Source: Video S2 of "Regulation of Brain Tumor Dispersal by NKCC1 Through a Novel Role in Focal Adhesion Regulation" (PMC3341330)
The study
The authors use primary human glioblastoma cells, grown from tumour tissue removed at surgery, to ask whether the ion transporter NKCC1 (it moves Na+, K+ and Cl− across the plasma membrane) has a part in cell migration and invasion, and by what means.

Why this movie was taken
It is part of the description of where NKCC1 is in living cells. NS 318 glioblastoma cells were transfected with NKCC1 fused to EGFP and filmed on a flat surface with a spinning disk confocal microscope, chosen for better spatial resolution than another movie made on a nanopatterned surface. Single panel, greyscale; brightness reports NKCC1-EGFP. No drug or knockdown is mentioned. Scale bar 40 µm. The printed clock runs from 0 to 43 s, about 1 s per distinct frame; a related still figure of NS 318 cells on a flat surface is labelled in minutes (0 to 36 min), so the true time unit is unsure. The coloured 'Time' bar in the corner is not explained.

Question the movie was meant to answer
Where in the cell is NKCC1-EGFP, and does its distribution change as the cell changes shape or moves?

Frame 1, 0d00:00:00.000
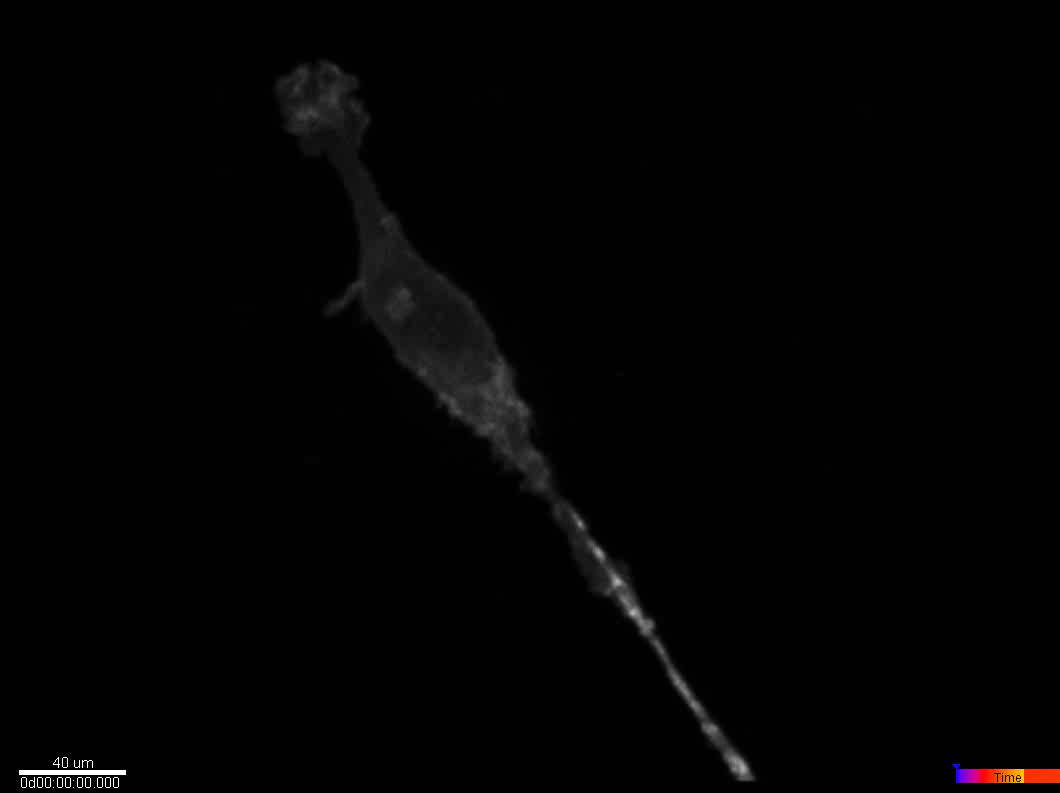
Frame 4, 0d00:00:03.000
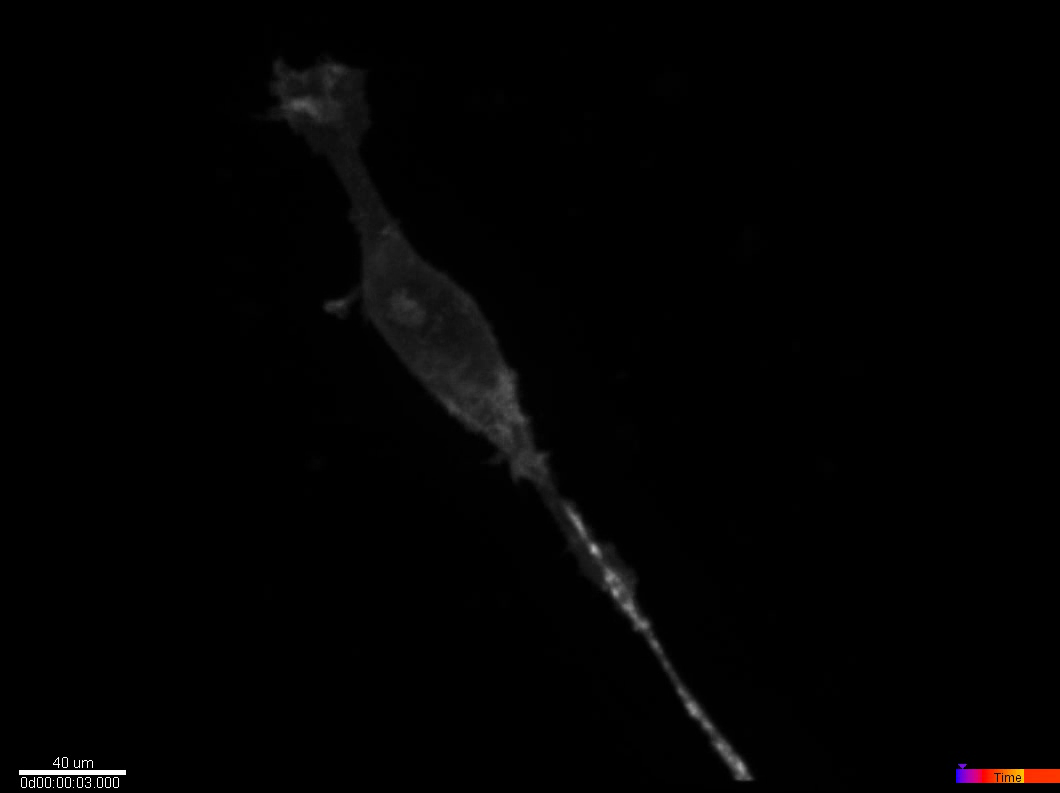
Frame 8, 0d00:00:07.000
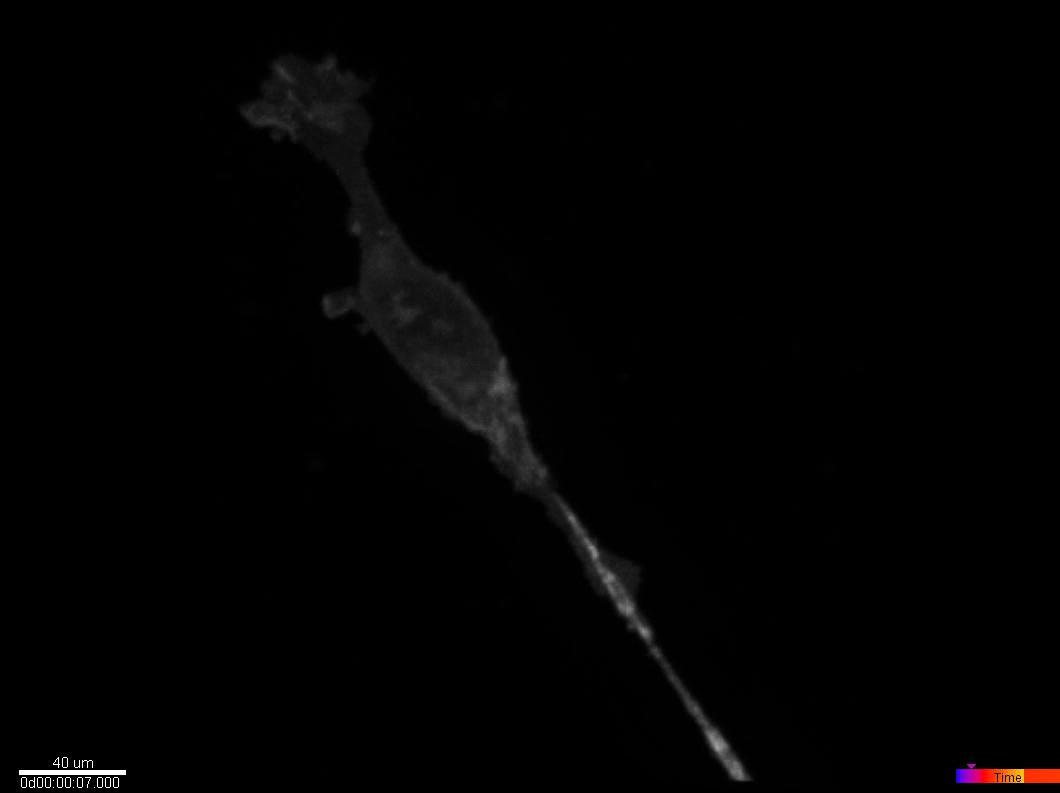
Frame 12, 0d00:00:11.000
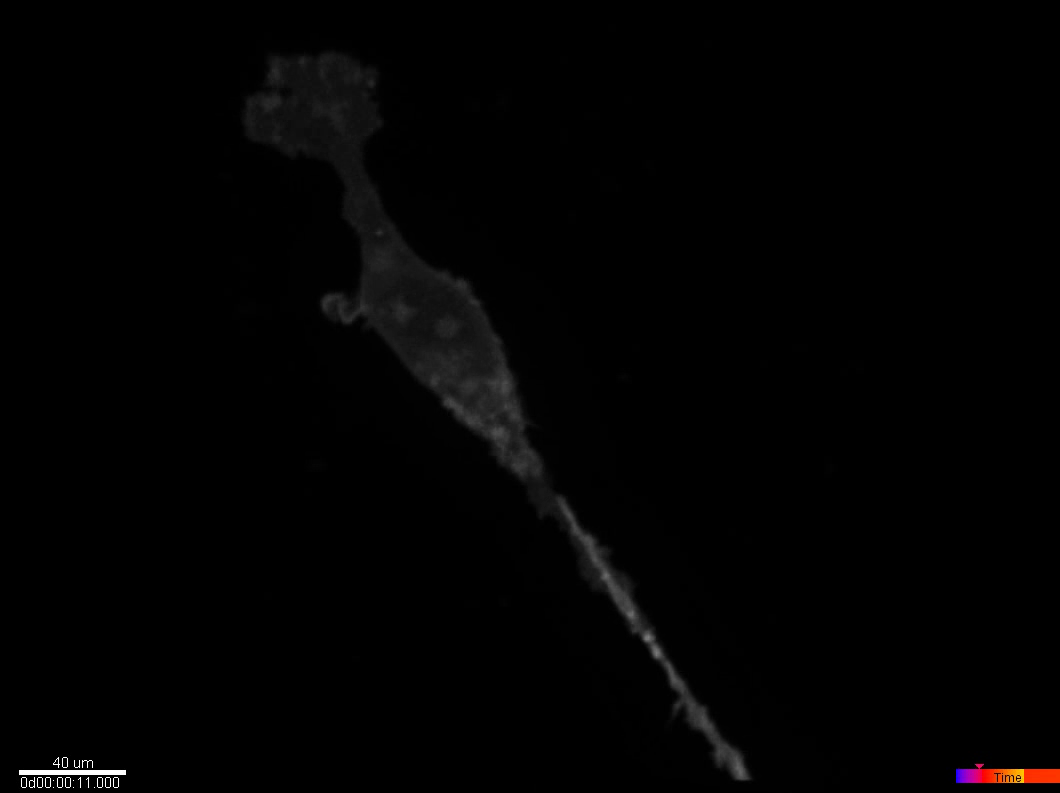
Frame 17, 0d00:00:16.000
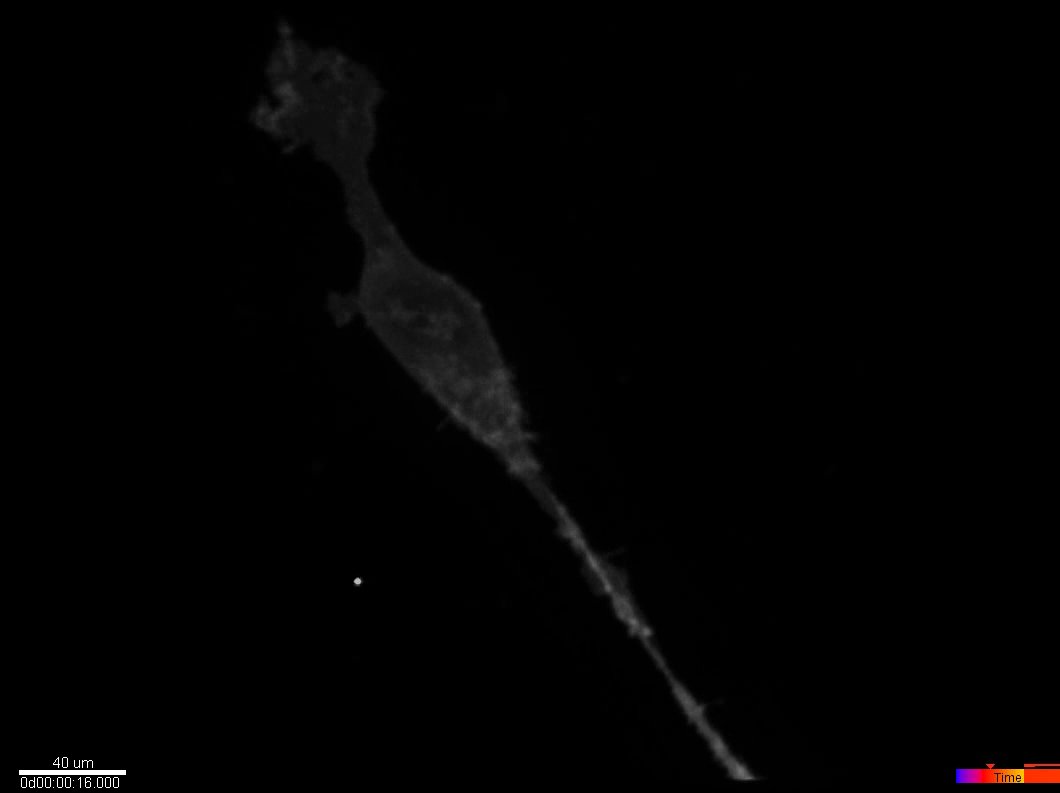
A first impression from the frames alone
NKCC1-EGFP signal shifts from the long process to the spreading end without a leading-edge band. Frames: the broad end opens from a compact crumpled pad (frames 1-3) to a sheet about twice as large (frames 29-44), while the long process dims. Earlier measurements in the notes put the broad end's share of visible signal at about 15% rising to 24%, and the long process at about 31% falling to 23%, with the body's share stable near 53%. Uniform bleaching would keep shares constant, and simple unfolding would dim the sheet without raising its total. Inference: membrane carrying NKCC1 may be moving between poles or being added at the spreading end, while the transporter stays dilute across the sheet. That would be polarisation by membrane budget and not by a concentrated edge domain. Better in-focus capture of a flat sheet, and loss of focus in the process, are the main rivals.

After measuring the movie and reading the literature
Spreading cell end gains label; source unproven
In the one cell filmed, one end flattens into a broad sheet and comes to hold a larger share of the visible labelled ion transporter while the long tail holds less, but unfolding of ruffled membrane may explain much of this and there is no sign that the tail supplies the front.

Tests that would settle the cause cannot be run: there is no membrane marker, no z-stack and no photo-marking, and the Methods read do not describe how the spinning-disk images were taken or projected. Everything below is one cell and one spreading event.

What is seen: one pole of the cell turns from a crumpled, ruffling knob into a broad thin sheet while the long process at the other pole dims. The first reader's numbers are right. The spreading end goes from 15% to 25% of visible NKCC1-EGFP signal, the process from 28% to 21%, with neck and body near 54-57%. All 15 threshold and cut settings agree. The top border crops the sheet late; after the stage is moved at frame 45 its signal steps up, so the gain was understated, and uneven illumination is excluded. Display gamma is unknown: all 10 settings keep the direction, but at gamma 2.2 the rise is only 10 to 13% and the end's absolute signal falls.

Is transporter moving between poles? No evidence for it. The end's signal follows its own area frame by frame (r 0.68) but not the process's loss (r -0.09, no clear lag), and the process loses most while the end gains little (frames 13-24). Of 13 tracked features in the process, 4 move away from the body, 4 toward it and 5 stay; correlation windows are mixed in time. Neither excludes unseen membrane flow, and the process leaves the field.

What explains the gain? Density in the sheet falls as area grows 2.3-fold, ruffle patches drop from a quarter of sheet signal to a few percent, and the flat sheet has no enriched rim. A uniform membrane label would look like this as folds open, and sections or maximum projections under-count folds. Two results go against unfolding as the whole story: the end gains about 1.4-1.9 fold relative to the body, and signal goes on rising with area after core density has already reached neck level. Local membrane addition is therefore open.

In the other NKCC1-EGFP movie, also one cell, area nearly doubles while total falls 18%, with no lasting one-pole gain during spreading.

The paper's Fig S7 shows this cell with arrowheads on ruffles but crops out the process, and no share measurement was found. Front-rear membrane budgets and unfolding are established ideas, and a true polar shift has been shown for SWELL1.

Verdict: the measurement is real; an ordinary explanation is most likely; transfer is unsupported.

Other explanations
1. Net transfer from long process to spreading end (first reader). For: opposite trends (level r -0.95), rough balance. Against: opposite trends are expected from bleaching plus spreading, shares must sum to 100, and frame increments are uncoupled (r -0.09, no clear lag). Process features: 13 tracks of at least 8 frames, 4 away from the body, 4 toward, 5 still, so no net direction. Windowed correlation gave mainly outward motion in frames 12-33 and inward motion in three distal windows after that. Visible features do not test unseen membrane flow. About 10%.
2. Local addition at the end, by exocytosis or from body/internal stores. For: gain relative to body. Untested: no vesicle or membrane marker. About 28% as main cause.
3. Display gamma or black-level clipping. Changes size, not sign (10 of 10 settings). About 5% as sole cause.
4. Vignetting. A 180-px stage move changed the sheet median only 15 to 16 grey. Rejected.
5. Uniform bleaching alone. Rejected at native scaling because the end rises in absolute grey; not excluded by that argument at high gamma, but shares still move.
6. Focus change in the process: plausible for its half, not separable.

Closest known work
Nearest opened: PMC5636814 (opened, passages). It sets out unfolding and membrane-flow models of front-rear membrane budget, cites Chen's 'retraction induced spreading' in fibroblasts, and finds constant surface area and rearward flow in flattened Dictyostelium by photobleaching. Left as new here: only a description of one NKCC1-EGFP glioblastoma cell, without the marker needed.
PMC3728925 (opened, passages): spreading epithelial cells draw on folded membrane reservoirs; whole cells, no NKCC1.
PMC9576788 (opened, passages): NHE1 at front, SWELL1 at rear of confined cells, with light-driven SWELL1 front/rear shift; a true polarity shift of another protein.
PMC3341330 (source, opened): same cell; ruffle localisation, no shares.
Abstract only, not opened: PMC2925818 (SNARE traffic in lamellipodia and ruffles), PMC8371123 (membrane reservoirs), PMC3936893 and PMC6282979 (NKCC1 in glioma migration).

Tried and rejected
My first draft said process features drift away from the body. A track count did not bear this out (4 away, 4 toward, 5 still of 13), so the claim is withdrawn to 'no net direction'. Vignetting: rejected by the stage jump. Threshold and cut changes: no effect. Gamma/offset: sign holds, size does not. Increment coupling of the two poles: none found; the same test does find end-area coupling (r 0.68). Edge-band test: none when flat, but it detects ruffle excess in frames 11-25. First S1 edge measure spoiled by blur and a low mask threshold, redone. First axis script crashed, rerun.

